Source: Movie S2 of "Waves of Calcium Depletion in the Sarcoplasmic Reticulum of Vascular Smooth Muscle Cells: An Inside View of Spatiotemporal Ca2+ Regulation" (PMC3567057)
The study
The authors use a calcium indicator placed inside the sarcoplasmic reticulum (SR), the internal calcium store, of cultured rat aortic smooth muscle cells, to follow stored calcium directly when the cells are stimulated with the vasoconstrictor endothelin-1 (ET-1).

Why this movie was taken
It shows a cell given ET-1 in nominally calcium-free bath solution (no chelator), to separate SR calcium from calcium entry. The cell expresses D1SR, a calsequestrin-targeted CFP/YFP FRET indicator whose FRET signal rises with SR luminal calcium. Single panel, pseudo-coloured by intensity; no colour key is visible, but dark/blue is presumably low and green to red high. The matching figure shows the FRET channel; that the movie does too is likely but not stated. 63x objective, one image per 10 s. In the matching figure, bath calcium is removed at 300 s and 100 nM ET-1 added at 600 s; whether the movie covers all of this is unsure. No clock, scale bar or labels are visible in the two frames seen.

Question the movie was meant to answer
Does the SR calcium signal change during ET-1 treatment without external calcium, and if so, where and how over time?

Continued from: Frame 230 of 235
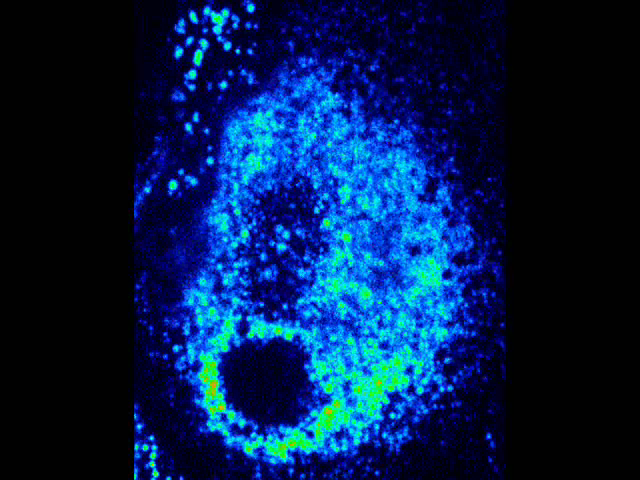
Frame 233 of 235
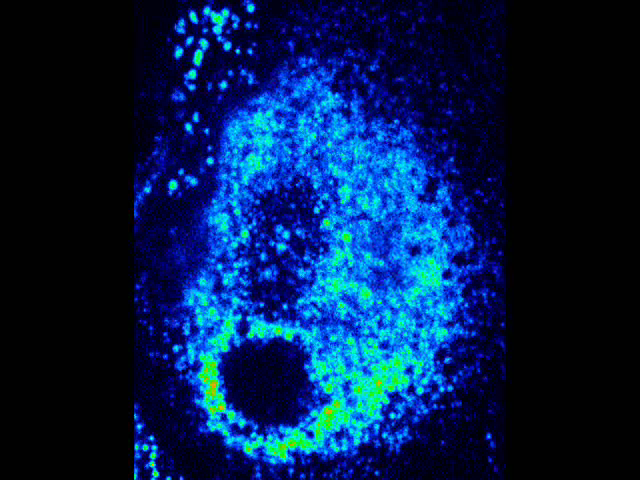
The SR shows no further loss or recovery of stored calcium. D1SR puncta over the nucleus, in the rim and in the neighbouring cells keep their places and strength, and the gap's margin does not move. These frames probably repeat the microscope image that arrived at frame 230, so their match adds almost no time and is not fresh evidence that SERCA uptake balances leak.

The movie is therefore ending with most of the SR still holding D1SR signal and one region dark, with no sign of it being refilled or spreading. A uniform ET-1 release through IP3 receptors should have dimmed the whole connected store, and that has not been seen. Displacement of SR, probably by a vacuole, still accounts best for the outward-shifted puncta, while local emptying without external calcium to reload it remains possible. Separate CFP and YFP images, or a membrane or SR-structure marker, would be needed to decide.

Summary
Vascular smooth muscle loads calcium into its SR with SERCA pumps and buffers it with calsequestrin. ET-1 generally acts through Gq, phospholipase C and IP3 to release that calcium. Without external calcium, refilling should depend mainly on recycling.

Each microscope image is held for six to eight frames, so the 235 frames are about 35 images, just under 6 min at one per 10 s. In the first 30 s (frames 1–23) the thin SR over the nucleus and along one nuclear margin faded, the margin by about 40% relative to distant SR, while the rest held. By frame 31 (40 s) puncta strengthened in one patch between the nucleus and the nearby cell edge. At frame 38 (50 s) a sharp-edged, signal-free gap opened there. It was about 95% of its final area by frame 103 (150 s), crept slightly until about frame 140, then stayed the same to the end, covering about 7% of the cell. SR puncta moved outward into a rim that was about 1.8 times as bright as distant SR at first and 1.3 times at the end. The SR over the nucleus slowly regained its starting signal, although the nuclear margin recovered only partly. Elsewhere the cell kept its signal apart from brightness changes shared with neighbours and background, and it showed no clear contraction.

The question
Partly answered. The D1SR signal changed strongly in one region: frame 22 shows intact SR, frame 71 a dark gap with a strengthened rim, and frames 163 and 233 the same gap without recovery. There was no large cell-wide depletion. A weaker, reversible fading occurred around the nucleus.

The movie does not establish that ET-1 caused this, because neither calcium removal nor ET-1 addition is marked. Nor does it show that the gap is calcium loss. A companion movie of the same study shows a similar gap growing beside the nucleus of another cell and is titled as a depletion wave arrested at the nuclear envelope, so local SR emptying that spreads slowly, stops and cannot refill is the study's apparent reading. In this cell, outward-moving puncta and a regional signal that fell only a few percent as the gap opened, although the gap area had held about a quarter of it, favour SR being pushed aside. Calcium recaptured by the rim could mimic part of that. A single intensity channel cannot separate calcium from indicator amount, focus or bleaching.

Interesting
1. The gap may be a large vacuole or the track of a halted depletion wave. Rounding, slowing growth and displaced puncta make the vacuole fairly likely, and small dark pockets in the rim and near the far cell edge (compare frames 22 and 233) might be smaller ones. Membrane and fluid-phase dyes, transmitted light and a calcium-insensitive SR marker could identify it; calcium-free bath without ET-1 would test the trigger.

2. SR signal over the nucleus fell before the gap opened and later recovered. It could be local release and reuptake, nuclear swelling or slow focus drift; I cannot choose. Z-stacks with CFP/YFP ratios and a nuclear dye would tell.

3. Puncta strengthened just before the gap opened in their midst. Crowded SR is the likeliest cause, but local overfilling that triggers release is possible. Faster ratio imaging with a cytosolic calcium indicator, plus a calcium-insensitive D1SR control, would separate them.

